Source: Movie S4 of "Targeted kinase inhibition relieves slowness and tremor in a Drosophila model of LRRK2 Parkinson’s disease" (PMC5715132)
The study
The authors express human LRRK2, normal or with Parkinson's-related mutations, in dopaminergic neurons of adult Drosophila and test the proboscis extension response, a reflex in which sugar on the legs makes the fly extend its proboscis.

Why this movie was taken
It is the Matlab analysis version of Movie S2, a sample recording of a TH>G2019S fly (LRRK2-G2019S driven in dopaminergic neurons by TH-GAL4); Movie S3 is the matching wild-type analysis. Male flies were glued ventral side up to card, left 2-3 h, then offered a droplet of 100 mM sucrose at the legs. The eye and the proboscis tip were marked in each frame and their separation measured. The colours are not defined in the text; the large red oval is presumably the eye mark and the green arc the proboscis-tip mark, over the camera image in blue. No fluorescent marker is described. Single panel. Filmed at 200 frames per second; playback timing of this file is not stated, and there is no printed clock or scale bar.

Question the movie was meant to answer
How does the distance between eye and proboscis tip change over time in this fly, and how fast and how smooth is the movement?

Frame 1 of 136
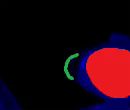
The proboscis extension response is a feeding reflex: sugar on the legs excites sweet-sensing neurons in the taste hairs, whose signals pass through the ventral nerve cord to the subesophageal zone, the brain's feeding centre. Motor neurons there drive small sets of muscles that swing out the rostrum, straighten the haustellum and open the labella; opposing muscles fold the proboscis back. From other work, dopamine is not the direct link in this chain but sets its gain. A dopaminergic neuron in the subesophageal zone, TH-VUM, promotes extension, and hunger raises sugar sensitivity through dopamine. In this fly, those TH neurons express human LRRK2-G2019S, a mutant with raised kinase activity, so the test is whether altered dopaminergic cells change the speed or steadiness of a movement made by other neurons and muscles.

The proboscis appears to be at or near rest, folded against the head: its presumed tip mark lies just in front of the head margin, separated from the marked eye by less than half the visible eye's width, with empty space beyond. This gives the starting distance. One frame cannot show whether sugar has reached the legs or whether the motor neurons are already firing.

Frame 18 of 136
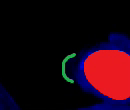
The proboscis stays folded, so the motor neurons that swing out the rostrum are probably not yet driving their muscles strongly enough to move it. The tip-to-eye distance is the same at the end of the interval as at the start. In between it varies by up to about a fifth without a trend, and since the mark's shape also changes from frame to frame, redrawing error explains this better than tremor.

Tip, eye and the dim head tissue behind them shift together by a small amount, so the head itself moved slightly, perhaps through the neck muscles, while the proboscis held its position on it. Measuring from the eye cancels that movement.

If each movie frame is one camera frame, this is about 85 ms of rest. It cannot yet be read as a slow G2019S response, because the moment of sugar contact is not identifiable.

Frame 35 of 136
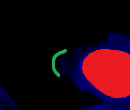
The proboscis has begun to extend, so motor drive from the subesophageal zone has probably now overcome its resting fold. The tip stays near its starting distance until frame 32, then moves outward by about a third of that distance by frame 35. This exceeds the earlier tracing variation, and the dim tissue behind the tip now reaches further from the head, so the step is real movement rather than redrawing.

The tip also shifts sideways relative to the eye, starting just before the outward step. An arc like this suggests the rostrum is rotating at its base. In other work, motor neuron MN9 and the protractor muscle it drives produce that first swing. Haustellum straightening and labellar opening cannot be resolved here.

If movie and camera frames match, the step took roughly 15 ms. That shows this G2019S fly can launch a rapid movement, but one step says little about smoothness, or whether dopamine has altered it.

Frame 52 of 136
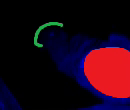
The fly carries the extension further, probably by recruiting its segments in sequence. The tip goes on outward to about frame 38, sweeps quickly around the eye to about frame 43, then advances more slowly and gradually to frame 52. The lobes that emerge beside the head, probably the maxillary palps on the rostrum, swing the same way. This supports the earlier reading of the rostrum rotating at its base. Because much of that motion runs sideways, eye-to-tip distance understates the work being done.

By frame 52 a notch separates the palps and rostrum from a distal segment, as expected if the haustellum is swinging away from the rostrum. In other work, separate motor neurons extend the haustellum and spread the labella (PMC5315463). The tip mark leaps outward between frames 49 and 52, but the labella themselves advance only about half as far, because the mark had been drawn short of their dim outer end. Neither the jump nor the broader mark therefore shows a sudden kick or labellar opening.

The whole advance takes about 85 ms if frames match. Its pace varies, but it shows no clear reversal, so there is no evidence of tremor yet.

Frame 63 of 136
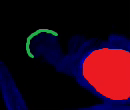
The haustellum is now unfolding at its joint with the rostrum. The distal segment swings away from the base and the notch between them deepens and widens, while the elbow and palps follow by roughly a third to a half as much. This supports the earlier reading of segments recruited in sequence, with haustellar extensor motor neurons probably now adding to continued rostrum protraction.

The tip sweeps fastest between frames 52 and 56, largely around the eye, then advances at roughly half that rate to frame 63. The second part runs outward, so the measured distance rises by about a seventh over the interval, and the elbow's outward shift shows that this gain is real. The small retreat of the mark at frame 57 coincides with a misshapen tracing, so it is not evidence of tremor.

The slowing could reflect retractor muscles or elastic recoil beginning to oppose extension; the joint still looks well bent, so its limit is a less likely cause. A long structure, possibly a foreleg, also moves closer to the proboscis, mainly after frame 59. The bulbous end beyond the haustellum is very probably the labella, but their opening remains unproven.

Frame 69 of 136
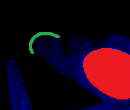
The proboscis has stopped advancing only part-way out: the haustellum is still clearly bent on the rostrum, so this is a stall and not full reach. Extensor drive is probably now balanced by elastic recoil and perhaps retractor muscles, since a joint at its limit would be straighter. The tip reaches furthest at about frames 66-67 and then sits slightly closer to the head by frame 69. The haustellum and elbow drift headward with it while the head outline stays put, so a slight early retraction is probably real, though too small to call a reversal or tremor.

This continues the slowing seen before frame 63. If frames match, the pause lasts about 30 ms. In other work the proboscis may pause extended when sugar reaches the labella, but no contact with the droplet is visible here.

The probable foreleg keeps swinging steadily toward the proboscis, though a gap remains. Leg motor circuits therefore seem to be active while the proboscis is nearly still, and the leg is not visibly pushing it back.

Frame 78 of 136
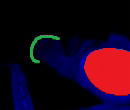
The proboscis stays partly extended but slowly gives ground and pivots on the head, so the hold is no longer static. The slight retraction suspected at frame 69 continues: tip and haustellum slip headward by about a twentieth of the eye-to-tip distance, slowly enough to be mistaken for wavering of the mark. From frame 73 the tip also swings sideways around the eye, toward the probable foreleg.

The elbow shifts the same way, by less, while the head outline stays put. That suggests rotation near the rostrum's base, probably from a changing balance between protractor and retractor muscles. Distance alone largely misses this swing. The hook in the mark at frame 72 is a tracing change, not evidence of labellar opening.

The foreleg keeps approaching without touching. If frames match, this spans about 45 ms and shows no repeated back-and-forth that would indicate tremor.

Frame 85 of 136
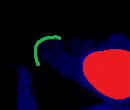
The fly goes on slowly drawing the partly extended proboscis in, so retractor muscles or elastic recoil probably hold a slight advantage over the protractors. Tip, haustellum, elbow and palps all drift headward together while the head outline holds still, which makes the withdrawal real. Since its furthest point near frame 67 the tip has given back about a tenth of its distance from the eye. The haustellum keeps its angle, so the rostrum is carrying it in and the joint is not folding. The swing toward the foreleg ends by about frame 81 and then starts to turn back.

The eye mark also reaches slightly further toward the proboscis, and the tip mark is redrawn between neighbouring frames. Only about half of the roughly tenth-part drop in marked distance over this interval is movement.

The probable foreleg moves inward and narrows the gap without contact, so it is not pushing the proboscis back. If frames match, these 35 ms show one slow drift and no regular oscillation.

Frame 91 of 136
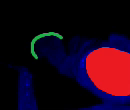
The fly pushes the proboscis out again slightly while swinging it back away from the probable foreleg, so extensor drive has probably regained a small advantage over the retractors. The tip moves fairly steadily through the interval. The elbow and the dim lower edge of the rostrum shift the same way by a little less, while most of the head outline stays put, so this is real movement, probably with rotation near the rostrum's base.

The slow withdrawal up to frame 85 therefore did not lead to folding. The eye mark also shrinks back from the bright head margin, so roughly half of the apparent gain in eye-to-tip separation is tracing.

The sideways swing toward the leg that began at frame 73 has now been fully undone. If frames match, that is one slow out-and-back adjustment over about 90 ms, not repeated oscillation, and it could be ordinary postural correction as easily as a G2019S effect. The foreleg edges inward only slightly, without contact, so it is not pushing the proboscis.

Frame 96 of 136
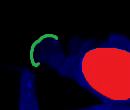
The fly straightens the haustellum on the rostrum and swings it back toward the probable foreleg, probably because haustellar extensor muscles have gained on their antagonists. The distal segment turns about its elbow by several degrees: its edges shift together and the notch beside the palps widens. The elbow and palps follow the tip by somewhat less than half as much, so the rostrum moves too. In other work the motor neuron of the rostrum protractor also extends the haustellum (PMC7316511), so one drive could produce both. The turn begins after frame 91.

The tip has now gone toward the leg, away and toward it again, which weakens my reading of a single postural correction. If frames match, this is irregular movement over tens of milliseconds; it could be unsteady control, but one cycle does not establish tremor or a G2019S effect.

Eye-to-tip distance largely misses the swing, and the eye mark has been redrawn nearer the proboscis, masking the small gain. The tip comes close to the foreleg, but contact is not clear. The labella form a rounded end wider than the haustellum, without visibly spreading here.

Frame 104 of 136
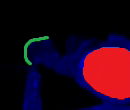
The fly extends the proboscis again at both joints, probably as haustellar extensors and rostrum protractors gain on their antagonists together. The haustellum straightens on its elbow by roughly another ten degrees, continuing the turn that began after frame 91. The elbow and palps move outward by less than half as much as the labella, which shows that the rostrum protracts too, while the head outline hardly shifts.

The labella advance almost continuously from frame 97. The marked tip seems to pause and then jump at frame 104, but most of that jump is redrawing. Eye-to-tip separation grows by about a seventh, little of it from the eye mark, so the gain is real. If frames match, this is one fairly smooth push over 40 ms, with no oscillation beyond tracing noise.

The probable foreleg swings in beneath the tip and overlaps its lower edge from about frame 101, though a side view cannot separate contact from overlap. It travels headward as the proboscis moves outward, so it is not pushing the proboscis out.

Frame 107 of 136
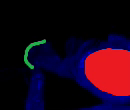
The fly swings the extended proboscis toward the probable foreleg without gaining reach, so the outward push seen up to frame 104 has stopped. The tip barely moves until frame 105, then shifts mainly sideways. The elbow, notch and palps follow by about half as much, while most of the head outline stays put. That gradient points to rotation near the rostrum's base, probably from a shifting balance of protractor and retractor muscles, with a little further haustellar straightening. The eye mark is drawn smaller and further back, so any gain in eye-to-tip distance here is largely tracing.

The foreleg continues headward until frame 106, then nearly stops beneath the tip. Contact is still uncertain. The proboscis moves toward the leg, so the leg is not pushing it away, but a light pull cannot be excluded.

This is another swing toward the leg. If frames match, it lasts about 10 ms. The spacing remains irregular, which fits unsteady control or ordinary repositioning better than regular tremor.

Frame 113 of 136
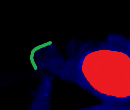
The fly is drawing the extended proboscis back toward the head, probably because the rostrum's retractor muscles are gaining on its protractors. The tip shifts slightly by frame 109, holds until 111, then moves headward more quickly. The elbow follows by about half as much, mainly after 110, and the rostrum's lower edge sags toward the leg side, while most of the head outline stays put. The notch stays open, so the haustellum is being carried inward rather than folding at its joint. Eye-to-tip distance falls by about a seventh, but roughly a third of that comes from the redrawn eye mark.

The probable foreleg also swings headward from frame 110, moving further than the tip. This shared direction means a pull from the leg could contribute, though the gap beneath the proboscis that is clear by frame 113 favours muscle-driven withdrawal. If frames match, this spans 30 ms. It may be the start of retraction or another irregular adjustment; it does not show rhythmic tremor.

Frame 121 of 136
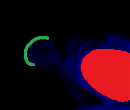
The fly first draws its proboscis in a little further, then pushes it out once more, so the withdrawal begun after frame 107 was another reversal and not the start of folding. The retreat ends at about frame 116, having cost roughly an eighth of the eye-to-tip distance. The labella then hold until frame 118 and advance by about a tenth by frame 121, also swinging away from the probable foreleg. The palps follow by less than half as much, with the notch still open. This fits renewed protractor drive rotating the rostrum, probably with some haustellar movement. The eye mark now sits slightly closer to the proboscis, so it does not create the gain.

The foreleg's joint sweeps headward, and its distal part, first stretched out beneath the proboscis, is drawn in. A gap still separates it from the rostrum at frame 120, after the advance began, which favours muscle drive. At frame 121 a dim band meets the rostrum's underside; it is probably the leg, and could then help lift the proboscis.

If frames match, the push takes about 15 ms. The repeated, irregular reversals now fit unsteady holding better than a single correction, but leg movement confounds a G2019S interpretation.

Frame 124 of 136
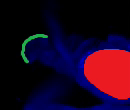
The fly keeps extending its proboscis while a leg sweeps up across its base, so muscle drive and mechanical pushing can no longer be cleanly separated. The labella move outward by about a twelfth of their distance from the eye, and away from the side the foreleg came from. Most of the outward gain comes by frame 122, as the leg first crosses the proboscis, and the advance then slows. The eye mark also retreats, so roughly half of the apparent gain in marked distance is tracing.

The dim band beneath the rostrum at frame 121 was the foreleg. At frames 122-123 it runs on into a bar emerging beyond the proboscis, between the haustellum and the palps, as if one leg crosses it. By frame 124 that bar lies across the notch, hiding the elbow, while another blurred structure lies below, perhaps the leg's proximal part.

The advance had begun before the leg arrived, which favours continuing protractor drive, but it is fastest as the leg comes up beneath, so a push is quite possible. These 15 ms, if frames match, therefore say little about G2019S.

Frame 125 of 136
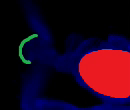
The fly sweeps its leg rapidly outward along the proboscis, from base toward tip, while the proboscis itself barely moves. The bar that hid the elbow now lies near the tip, and the open notch is visible again, so the haustellum has not folded. The blurred part on the other side of the proboscis swings outward too, and the two seem to converge behind or in front of it. This favours one bent leg over two separate legs, though the joint is hidden.

The leg travels several times further than the tip, whose outward shift is within redrawing error. The leg therefore slides past more than it carries the proboscis, although light contact remains possible. In other work, flies clean the proboscis with just such foreleg sweeps down its extended length (PMC4136539), so grooming is a serious possibility; one sweep cannot prove it.

The eye mark is redrawn toward the proboscis by more than the tip moves, so any fall in measured distance here is tracing, not retraction or a G2019S effect.

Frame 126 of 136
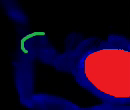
The fly carries its leg outward to the proboscis tip, probably extending it at the joint furthest from the tip. The structure below now resolves into a nearly straight segment that meets a second segment at a sharp bend, much as tibia meets femur. The bend moves little, while the part beyond the proboscis swings several times further, so the leg is pivoting there. The two visible lengths meet near the tip at an angle, which strengthens the case for one jointed leg, perhaps tibia and tarsus.

The rostrum and notch hold their place, so the proboscis remains extended. Its tip mark shifts sideways, away from the bent leg, and slightly headward, but loses its lower end where the leg overlaps it. A small deflection by contact is possible; occlusion changing the trace is at least as likely. The eye mark also retreats by more than the tip's outer edge moves, so any gain in eye-to-tip distance here is not extension, nor evidence of tremor or a G2019S effect.

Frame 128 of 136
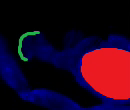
The fly swings its leg clear of the proboscis, probably by extending the joint at its bend: the segment beyond the bend turns outward, the angle opens, and by frame 128 a gap separates it from the tip. The bend itself shifts much less, which supports one jointed leg pivoting there.

The proboscis stays extended without the leg touching it, so muscle drive can hold this posture unaided. The distal segment's edge drifts outward steadily, and the palps move outward and away from the leg while the head outline stays put. The rostrum is therefore probably still protracting, although release from light contact could contribute. The eye mark advances by about as much as the tip, so eye-to-tip distance hides this gain.

The tip mark regains its lower end as the leg leaves, so part of its sideways shift at frame 126 was occlusion. The labella do not swing back, however, so the rest was real movement away from the leg side. The indentation behind the rounded tip marks the probable base of the labella, but opening remains unproven. No tremor is evident in about 10 ms, if frames match.

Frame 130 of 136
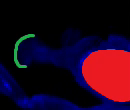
The fly extends the proboscis further and swings its distal segment toward the side the leg has just left, probably by combining rostrum protraction with haustellar straightening. The labella move straight outward to frame 129, then further outward and sideways by frame 130. The haustellum and its elbow shift outward with them, as does the faint lobe beside the elbow, perhaps a maxillary palp, which sits on the rostrum. That lobe and the tip move in opposite sideways directions, so the distal segment is turning at its joint as well as being carried.

Eye-to-tip distance rises by about a thirteenth, little of it from the eye mark's slight retreat. The leg keeps swinging away and its bend now shifts too, so more than one leg joint is probably moving. With a clear gap, the leg cannot be pushing this advance, which makes muscle drive the better explanation.

The indentation behind the tip travels with it, which supports real anatomy, but labellar opening remains unproven. If frames match, this is a quickening of the outward drift already under way, over about 10 ms, without oscillation.

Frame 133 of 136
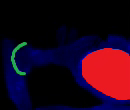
The fly straightens its proboscis further, swinging the distal segment toward the leg side, probably as haustellar extensors add to rostrum protraction. The sideways swing is fastest by frame 131. A bright point on the haustellum then continues outward, the bend beneath it flattens, and the head outline stays put. The faint lobe beside the elbow shifts outward and resolves into two, which supports the palp reading, probably the pair.

With the tip unmarked at frame 132, its end is visible: it flares wider than the haustellum on both sides. These are very probably the labella, perhaps spread, although when they opened cannot be seen. The missing mark also leaves no traced tip position for that frame.

The leg reverses, its distal segment swinging back across the tip by frame 133. The proboscis turned before this overlap, so the leg did not start the movement. Eye-to-tip distance rises only about 4%, so it largely misses this swing. Haustellum and rostrum now lie nearly in line and the tip is further out than at any earlier time. This is the extension being completed after the long stall, not another wavering adjustment or tremor.

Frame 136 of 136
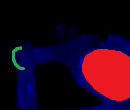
The fly keeps its proboscis extended to the end of the recording while the leg swings headward and settles across the labella. The leg travels fastest between frames 133 and 134, then slows markedly, and its sharper outline fits that slowing. Contact with the labella, or a braking contraction of leg muscles, could explain this; a side view cannot separate them.

The haustellum and the palps shift slightly away from the leg side while the head outline stays put, reversing part of the haustellum's previous swing. A light push from the leg is plausible, though rostrum muscles could do the same. Eye-to-tip distance is unchanged within tracing error. The shorter tip mark reflects leg overlap, not labellar closure.

If frames match, this fly rests, extends part-way, wavers there for more than 250 ms and only then straightens fully, all within about 680 ms, and it never folds. That suggests an interrupted, unsteady extension without rhythmic tremor. Linking it to G2019S in dopaminergic neurons requires comparison with wild-type LRRK2 across many flies.

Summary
Sugar on the legs excites sweet-sensing neurons, and the subesophageal zone then drives the muscles that swing out the rostrum, straighten the haustellum and open the labella. From other work, dopamine tunes the gain of this reflex. Here the dopaminergic neurons express LRRK2-G2019S, but the muscles are driven by other neurons.

Times assume one movie frame per camera frame (5 ms each). The proboscis stays folded to about frame 32 (155 ms), then extends in two phases. First the rostrum rotates and the haustellum begins to unfold, but the advance stalls part-way by about frame 63 (310 ms) with the joint still bent. Until frame 118 (585 ms) the proboscis wavers there, drawing in, pushing out and swinging sideways, probably from a shifting balance between extending and retracting muscles. Then, from frame 118 to about 133 (660 ms), rostrum protraction and haustellar straightening complete the extension. A leg sweeps across the proboscis, base to tip, at frames 121–128, in the middle of this second phase. At frame 136 (675 ms) the proboscis is still extended, with the leg across its tip.

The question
Answered for this fly in relative terms. The eye-to-tip gap roughly triples: it reaches about two and a half times its resting value by frame 63, stays near that through frame 118, and ends just over three times larger. Fast phases (frames 32–43, 118–122, 128–131) alternate with a slower advance, the long stall, and withdrawals at frames 67–85 and 107–116. The jump of the tip mark at frames 49–52 is about half redrawing.

In the matching wild-type recording the gap grows by a similar factor in one nearly continuous sweep. It goes from a quarter to nine-tenths of the full rise in about 65 ms, against about 460 ms here. The first fast phase here is about as quick as the wild-type sweep, so this fly is slow mainly because it stalls. During comparable 130 ms stretches of holding, its tip wanders sideways about three times as far. The wander is slow and irregular, mostly below about 10 Hz, without clear fast rhythmic tremor, although a very fine tremor could be missed. Absolute speed is unknown without a scale, and sugar contact is not visible, so latency is too. One fly of each kind cannot show that G2019S causes the difference, and only this fly's leg sweeps over its proboscis.

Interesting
1. The fly brings a leg to the proboscis during the stall, sweeps it from base to tip, and returns it to the tip (frames 69–136). In other work flies clean a partly extended proboscis with such sweeps (PMC4136539), so a grooming program may have interrupted or mixed with feeding. I am confident of the movement but not its purpose. Film more trials with a second camera, and repeat with the forelegs restrained to see whether the stall and reversals persist.

2. The proboscis often swings sideways with little change in eye distance (frames 38–43, 73–91, 104–109), so distance alone probably underestimates unsteadiness. I am fairly sure. Track both joint angles and compare many G2019S and wild-type LRRK2 flies.

3. The stall happens with the haustellum still bent, and the joint opens fully only at frames 128–133. Rostrum and haustellum mostly move together in between (frames 91–107), as expected if the rostrum protractor's motor neuron also extends the haustellum (PMC7316511). Weak or interrupted drive to that neuron could therefore explain an incomplete first extension. I am fairly sure of the bent joint, but that cause is a guess. Record or image the motor neurons of each joint while silencing or activating TH-VUM.

